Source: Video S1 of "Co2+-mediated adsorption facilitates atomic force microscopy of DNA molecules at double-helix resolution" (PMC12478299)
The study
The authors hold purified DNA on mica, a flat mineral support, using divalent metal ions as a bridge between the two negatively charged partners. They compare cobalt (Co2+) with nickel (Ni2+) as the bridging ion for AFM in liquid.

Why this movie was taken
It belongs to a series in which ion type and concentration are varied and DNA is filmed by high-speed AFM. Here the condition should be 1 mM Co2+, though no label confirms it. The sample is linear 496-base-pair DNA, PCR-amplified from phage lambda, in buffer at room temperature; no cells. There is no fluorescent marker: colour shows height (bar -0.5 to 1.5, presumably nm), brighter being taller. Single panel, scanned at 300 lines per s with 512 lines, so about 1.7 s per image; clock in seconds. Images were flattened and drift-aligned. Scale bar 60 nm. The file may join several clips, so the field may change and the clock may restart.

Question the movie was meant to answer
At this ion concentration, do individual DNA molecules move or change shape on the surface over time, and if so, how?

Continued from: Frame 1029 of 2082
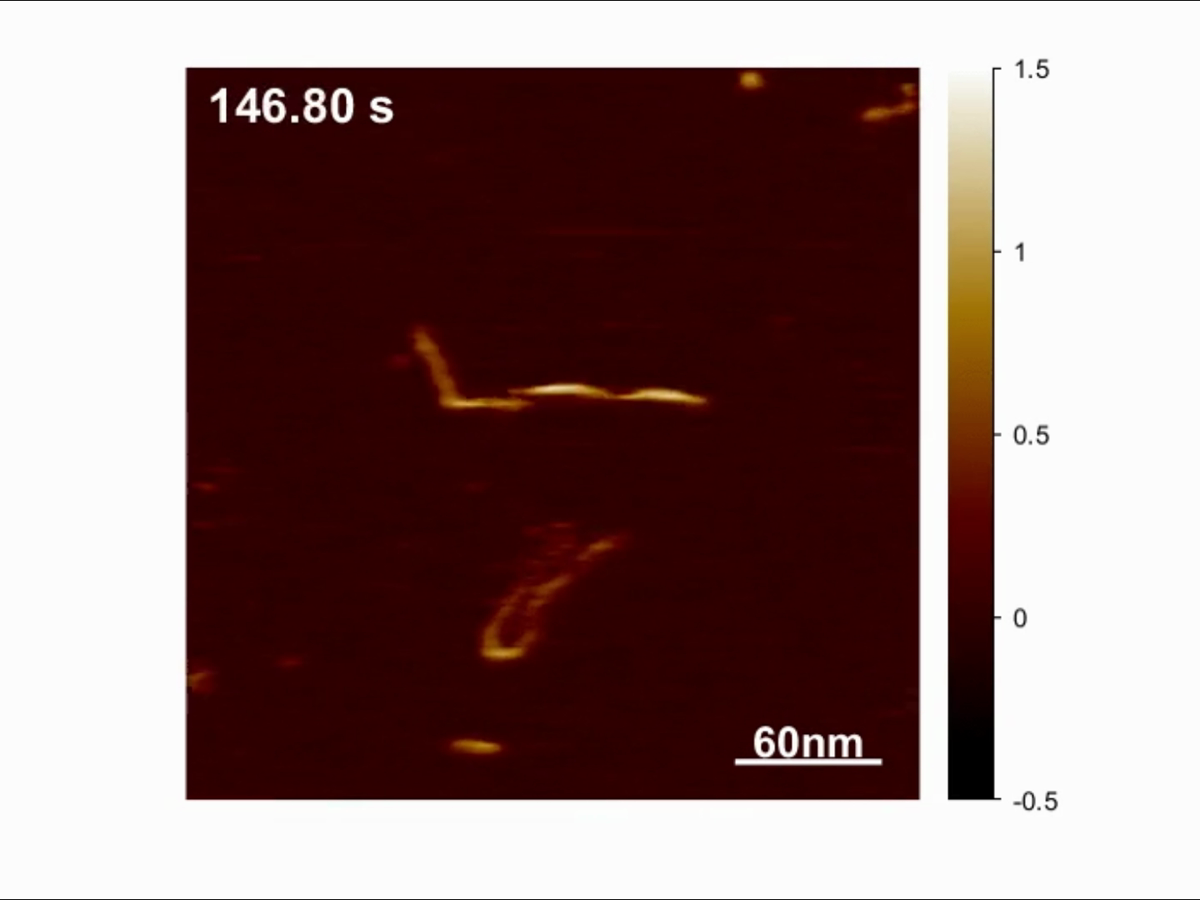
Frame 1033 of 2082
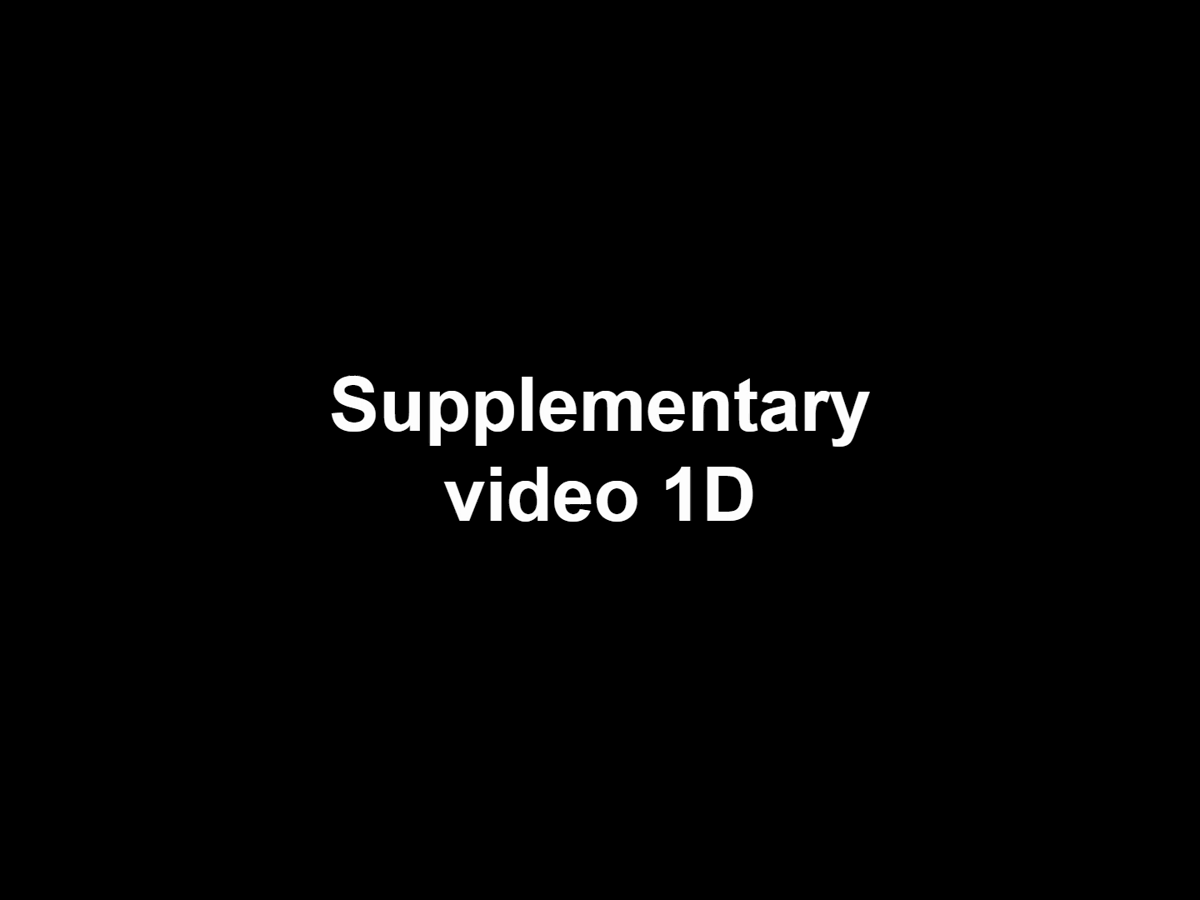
This pair of duplexes leaves the record through an editing cut: a title card for video 1D replaces the surface, so nothing here shows desorption or release. At 146.80 s, the last image before the cut, both molecules were still on the mica, the upper one extended with one bent arm and the lower one folded as a hairpin with blurred tips.

Over about two and a half minutes, cation bridges kept both duplexes adsorbed while letting them change shape extensively. Clip 1C supports partial pinning but weakens the rule that middles hold and only ends move, because the lower molecule refolded along much of its length. The upper one's middle also shows a small offset at 146.80 s, possibly a slip during the scan. Whether the hairpin would have lasted is unknown. The card names no ion or concentration, so differences in 1D could reflect another condition or simply different molecules.

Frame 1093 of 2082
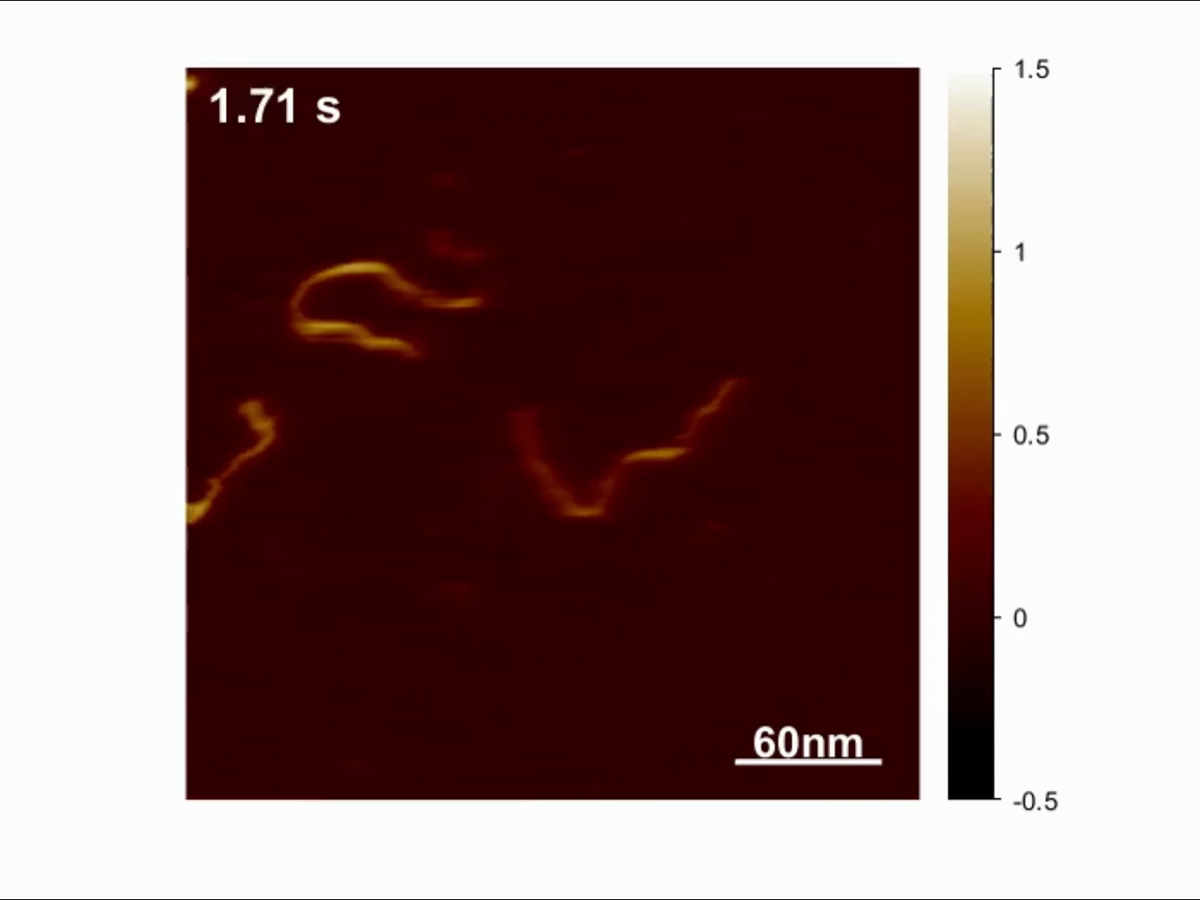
Three new duplexes are adsorbed on a fresh patch of mica, and their mostly unbroken contours mean cation bridges held much of each one while the tip crossed it. The two complete molecules each trace to about 140 nm, matching the upper duplex in 1C and again somewhat short of 170 nm; the third is cut off by the image border.

One duplex is bent into a U about 25 nm across. For DNA with a 50 nm persistence length, that turn should cost roughly 6 kT, so several bridges probably hold it shut, although cations may also weaken repulsion between its arms. The other has a V-shaped corner, then a step and a rising arm. Its left arm is low and broad, probably because it shifted between scan lines and is the more loosely held end. The faint patches nearby could be fragments or ion deposits. One image cannot show whether the U or the corner lasts.

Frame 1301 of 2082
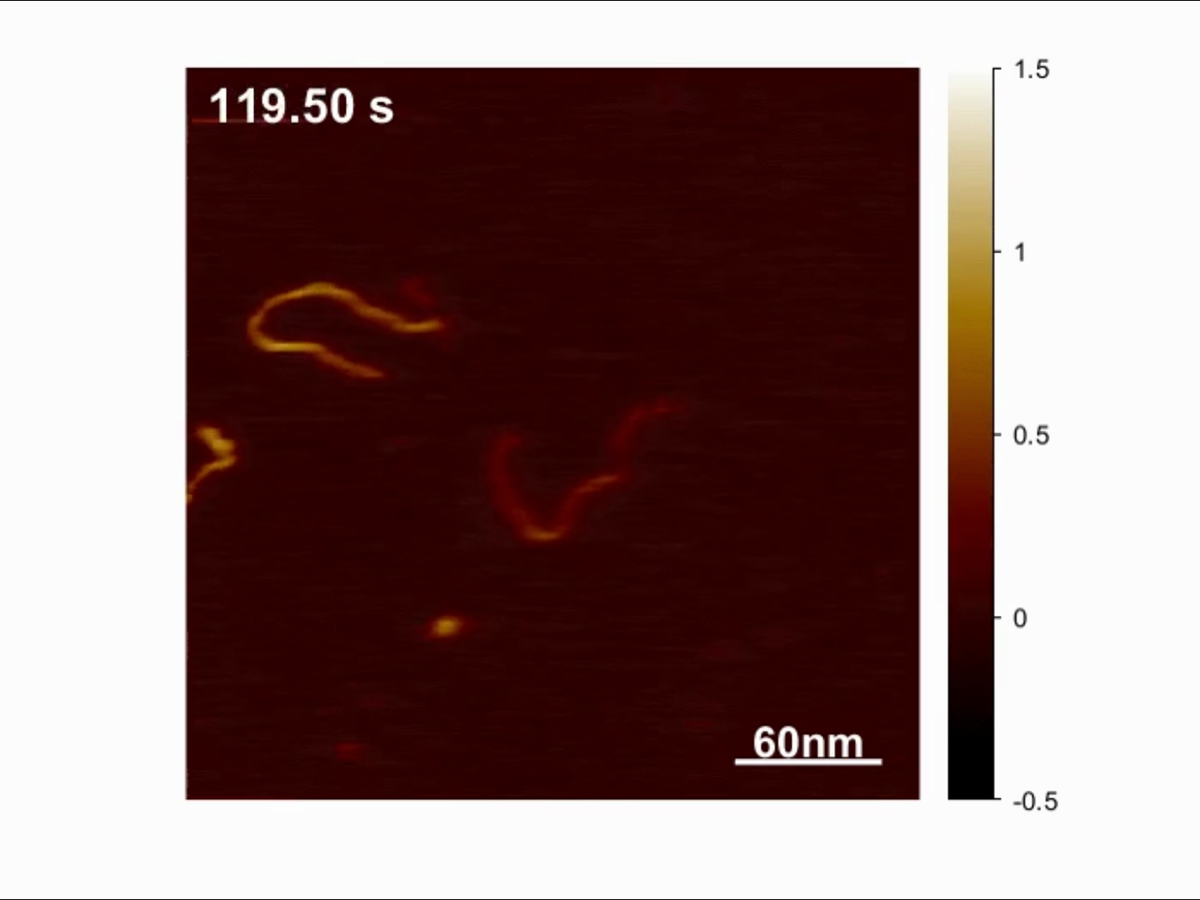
The U-shaped duplex proves firmly held: its costly turn, still about 25 nm across, survives roughly two minutes, so cation bridges along it are probably renewed faster than the bend can spring open. Its outline at the turn shifts only slightly. Its lower arm alternates instead, from a stepped contour to a nearly straight one by about 34 s and back to a kinked one from about 70 s, while the other end frays briefly at 59.73 s and is sharp again by 80.21 s.

The V-shaped duplex keeps its corner but loosens beyond it. Its right arm's tip first bends over at 64.85 s, is ragged at 80.21 s and then mostly lies flatter, while its left arm curves inward by 98.99 s; together these bring its ends from about 90 nm to about 70 nm apart. That left arm has stayed low and broad throughout, which suggests rapid jitter on few bridges; compression by the tip could contribute. The third duplex's end uncurls at 59.73 s and is curled again by 80.21 s.

A small particle, seen from 39.25 s, changes place by roughly 15–30 nm between views if it is one object, so it is held more weakly than the DNA.

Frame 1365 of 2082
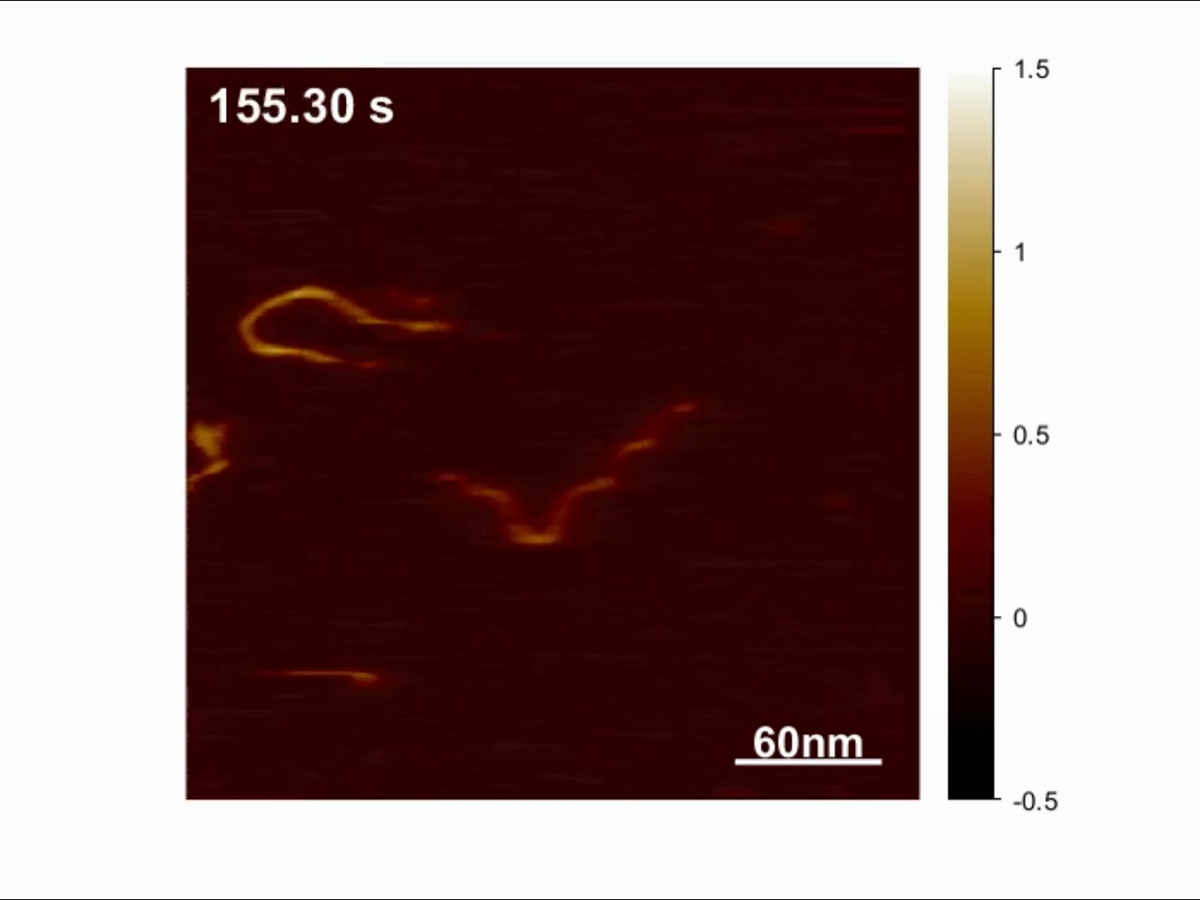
The V-shaped duplex opens outward around a corner that still holds. Its right arm is upright by 131.40 s, drawing the tips to about 50 nm, and they end about 105 nm apart. The left arm, upright at 131.40 s, appears ragged between old and outward positions at 138.20 s, is upright again at 139.90 s, blurs at 141.70 s and lies outward from 145.10 s. Its bridges therefore failed at least twice before the new position held. The right arm stays upright to 141.70 s and has also swung outward by 145.10 s, so both arms opened within a few seconds of each other. Stiffness favours such opening, though the near coincidence makes a push by the tip plausible. The left arm looks taller once it lies flatter, so scan direction partly explains its earlier faintness; yet the U's upright turn stays sharp, which supports looser holding of the V.

The U's turn persists, while its lower arm, kinked at 119.50 s, smooths by about 140 s. At 155.30 s its upper arm is offset and its lower tip frayed, perhaps from slipping during the scan. The third duplex's end uncurls at 138.20 s and re-curls. The particle shifts about 30 nm, then smears along the scan, consistent with weak attachment.

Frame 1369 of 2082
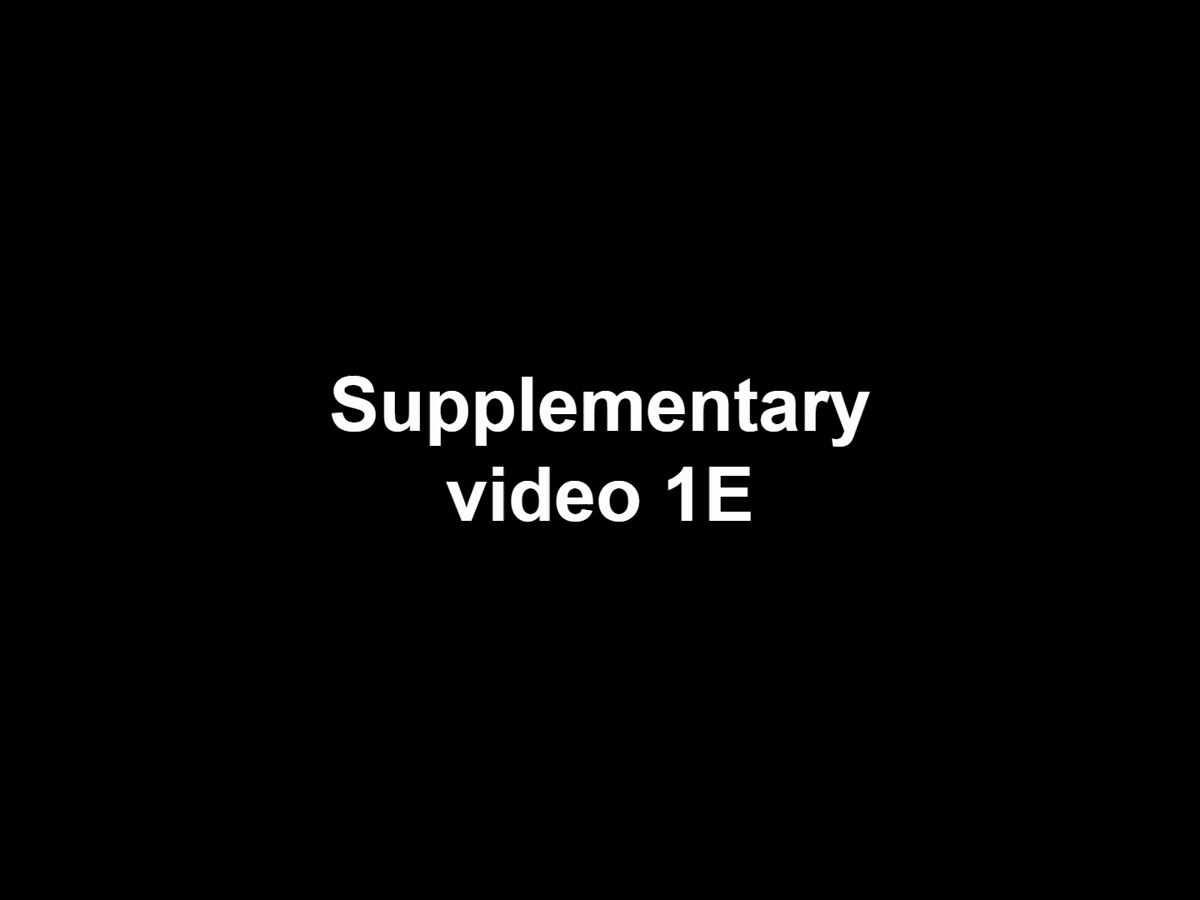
The three duplexes of clip 1D leave the record through an editing cut to a title card for video 1E, so their disappearance says nothing about desorption. At 155.30 s, the last image before the cut, all three were still adsorbed: the U kept its turn, the V had opened wide around its corner, and the third duplex remained curled at the border.

Over about two and a half minutes, 1D shows that cation bridges can hold a costly bend in one duplex while a neighbour in the same solution opens, so holding strength varies from place to place, probably with how many bridges each stretch happens to have. It also restores some weight to the pattern of held middles and mobile ends that 1C weakened. Whether the U's offset upper arm signalled a lasting slip is unknown. The card gives no ion or concentration, so 1E may differ in condition or only in molecules.

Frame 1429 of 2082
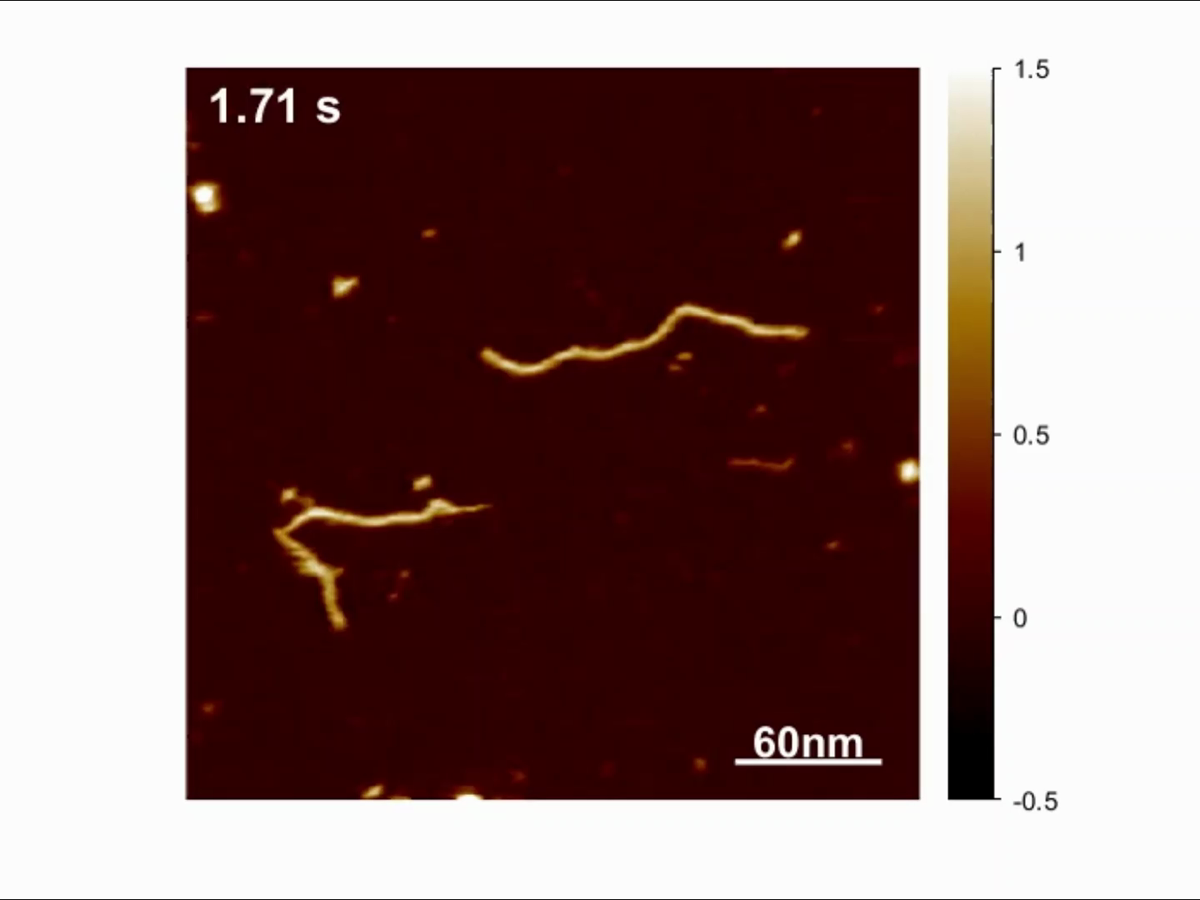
Two new duplexes lie on fresh mica, and at 1.71 s one is well held while its neighbour is loosening at both ends. The upper duplex traces sharply from tip to tip, so cation bridges probably held all of it during the scan. Its gently wavy contour is about 140 nm, with ends roughly 130 nm apart. That is close to what a stiff chain relaxed in two dimensions would give, so these bridges need not be holding much bending strain.

The lower duplex appears to have a sharp corner. Just beyond it, the shorter arm breaks into comb-like teeth, probably repeated sideways jitter over tens of milliseconds, and the corner itself may partly be drawn by that motion. Its opposite tip thins to a tail, probably also from movement, although strand fraying is possible.

Because this still, sharp-ended duplex also measures about 140 nm, moving ends cannot explain why complete duplexes keep falling short of 170 nm; calibration or unresolved small bends are likelier. The low, thin thread nearby, about 24 nm long, could be single-stranded DNA or a fragment.

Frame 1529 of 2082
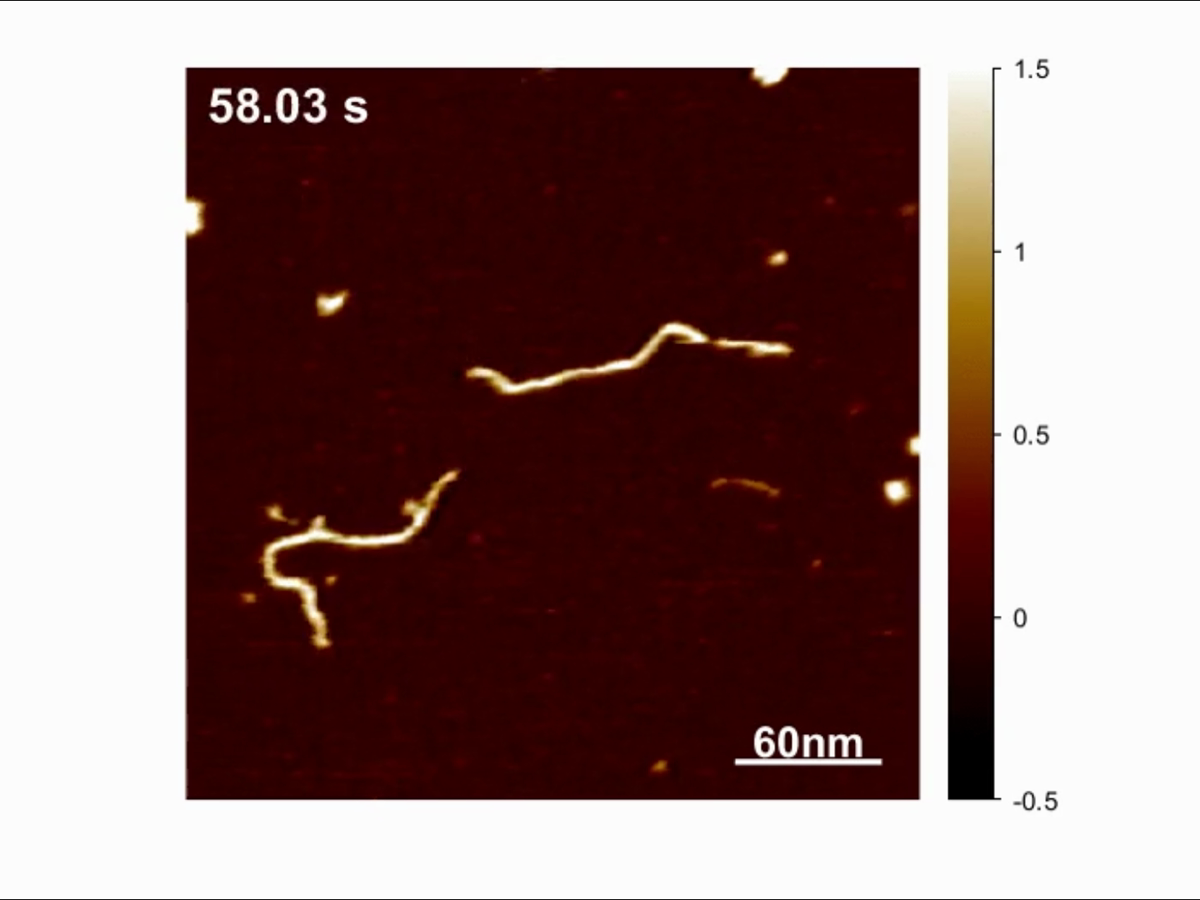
The lower duplex holds a rounded turn, while bridge exchange continues at both ends. The sharp corner and comb-like teeth of 1.71 s are already replaced by this turn at 3.41 s, so much of that corner was probably motion during one scan. The turn, about 20 nm across, then persists to 58.03 s, presumably held by several renewed cation bridges. Beyond it, the lower tip is ragged at 18.77 s, curls back at 49.49 s and has reopened by 58.03 s. The opposite arm bends up and flattens repeatedly: it is raised by 5.12 s, flatter near 30 s, nearly straight at 49.49 s and up against a neighbouring speck at 58.03 s. The speck may help catch it, but this arm takes raised positions without touching it.

The upper duplex looks doubled in its middle at 18.77 s and is ragged there again at 32.43 s, then lies straighter by about 50 s, probably small slips that let stiffness remove a gentle bend. Its left end wavers, and its right arm looks offset just past the bend at 58.03 s, so that stretch may now be loosening too. The thin thread stays in place but changes curvature, which leaves its identity open.

